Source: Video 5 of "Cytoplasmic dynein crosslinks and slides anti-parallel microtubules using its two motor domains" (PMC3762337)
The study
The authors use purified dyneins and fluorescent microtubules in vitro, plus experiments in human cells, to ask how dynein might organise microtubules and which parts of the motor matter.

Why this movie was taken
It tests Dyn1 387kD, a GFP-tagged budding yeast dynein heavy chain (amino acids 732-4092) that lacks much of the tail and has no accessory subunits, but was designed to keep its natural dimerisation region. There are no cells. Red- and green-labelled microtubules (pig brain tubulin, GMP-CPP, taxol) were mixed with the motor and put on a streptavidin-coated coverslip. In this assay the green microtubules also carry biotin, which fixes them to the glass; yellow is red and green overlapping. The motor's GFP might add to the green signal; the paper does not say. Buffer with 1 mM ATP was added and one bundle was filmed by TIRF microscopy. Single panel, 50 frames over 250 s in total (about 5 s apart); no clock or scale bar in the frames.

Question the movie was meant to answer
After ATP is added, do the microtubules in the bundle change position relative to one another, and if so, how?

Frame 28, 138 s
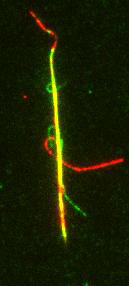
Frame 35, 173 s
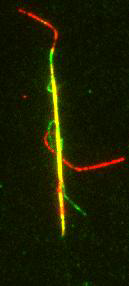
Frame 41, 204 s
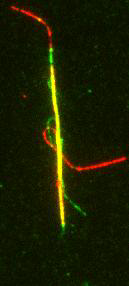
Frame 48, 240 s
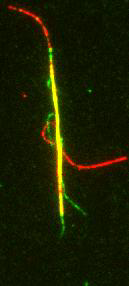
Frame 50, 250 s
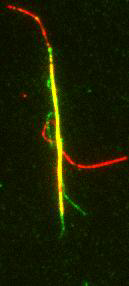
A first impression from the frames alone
Expelled microtubule stays joined end to end with its track for about a minute after visible overlap is lost. Frames: resolvable overlap is gone by about 184-189 s, yet the trailing end of the expelled filament stays at the track tip to 250 s, while the bend in the filament opens and the tip swings straight. Established: processive motors often walk off microtubule ends, so the link might be expected to fail when overlap is lost. Inference: a few dyneins may hold at a filament end or in an overlap too short to resolve, giving a flexible end-to-end joint. This would matter for how a minus-end motor tethers microtubule ends. Sticking of the distal part to the glass could also keep the filament in place.

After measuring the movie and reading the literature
Slid-out microtubule stays joined at its track's end
A microtubule that dynein has pushed almost completely off another stops moving outward and stays attached at the very end for about a minute, behaviour that the paper already describes for a sister motor and pictures for this same motor.

Dynein walks toward microtubule minus ends. When it bridges two anti-parallel microtubules it slides them apart, and one might expect the pair to separate when overlap runs out. Here one red microtubule is pushed out of the top of a bundle and, the first reader noted, stays joined to the green tip after overlap has vanished.

What could not be tested comes first. No channel shows the motor alone, no end is polarity-marked, and nobody pulled on the joint. The cause is therefore inferred.

The persistence is seen, in one filament. Its length beyond the green tip grows at about 40 nm/s until roughly 163 s, then flattens. A speck carried on it moves at most 1 pixel, about 0.1 um, relative to the tip from 184 to 250 s. Meanwhile the bend opens and the outer part shifts 0.8-1.0 um, so the filament is not rigidly glued to the glass.

The loss of overlap is not supported. Red and green edges overlap by 4.7 pixels at 184 s and about 3 pixels at 235 s. The same measure reads zero on synthetic ends that just meet. Real overlap is probably 0.2-0.4 um. The axial colour offset remains unsettled, so this is a best estimate.

Across the paper's material, 3 of 4 end junctions hold to the end of the record: this movie, Video 4 and Figure 3G. One, in Video 2, bends the green tip aside and then breaks, and the tip springs back. Such a joint can carry load but is not permanent. Videos 3, 6 and 7 end too early. Against a general residual overlap, the last panels of Figure 3G show little or no yellow.

The best explanation is a few dyneins crosslinking the last stretch and acting as a hinge, at about two in three. Contact with the glass, or an inactive link, could do the same. A rise of green at the junction is confounded by bleed-through.

The paper already contains the finding. It says that with GST-dimerised dynein microtubules frequently reached the track end and swivelled there, marked in Figure 2A. Figure 3G shows the same for the motor used here, held for roughly 90 s, and the supplement shows this filament still joined. The nearest other paper read, on PRC1 and Kif4A, reports stalls at short terminal overlaps made by end-tags. Only the measured slow-down and possible residual overlap of one filament are left as new, so interest is low.

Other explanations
1. The distal part rests on the glass and holds the filament: about 13% as main cause. For: little sideways fluctuation; distal part stays bright while the middle dims. Against: it shifts 0.8-1.0 um along its axis; Figure 3G holds with a free part that swings and fades. Friction may still contribute.
2. Motor-independent or inactive link (rigor head, aggregate, stray biotin link): about 12%. For: a stall with ATP present. Against: the same filament slid smoothly at 40 nm/s just before. No test possible here.
3. True tip-to-tip joint with zero overlap (a form of the first reader's idea): about 8%. For: Figure 3G's last panels show little overlap; axial colour offset is not settled. Against: 3-5 px measured here and the estimator reads 0 for a true 0.
4. Drift, repeated frames, display: about 1%.

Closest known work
PMC3762337 (source, opened): nearest. Same end attachment, in words for the GST dimer and in pictures for this construct; no dwell time or residual overlap measured.
PMC6200392 (Wijeratne and Subramanian 2018, passages opened): sliding anti-parallel microtubules stall with a stable short terminal overlap; there PRC1-Kif4A end-tags make the stop.
PMC6659695 (passages opened): yeast dynein motor domains bind more strongly under backward than forward load; no microtubule pair.
PMC4764591 (passages opened): dynein clusters minus ends in extract; different end and system.
PMC11812572 (abstract only): NuMA connects dynein to minus ends.
Left as new: only the measured slow-down and possible residual overlap, from one filament.

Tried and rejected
'Visible overlap is lost': rejected by edge measurement, with a synthetic control that reads 0 for 0. Axial colour registration from a horizontal red filament: inconclusive, the green there may be bleed-through. Junction green as dynein signal: not separable from bleed-through. Automated trailing-end tracking in Video 4 failed after about frame 52 because of a neighbouring red filament; judged by eye. Automated track-end measurement in Video 6 was unreliable; its trailing end slows from about 4 to about 2 px per frame in the last 3 frames with overlap remaining, so not counted. Searches found nothing closer. My first version overlooked Figure 3G and called the source report partial; corrected after opening it.

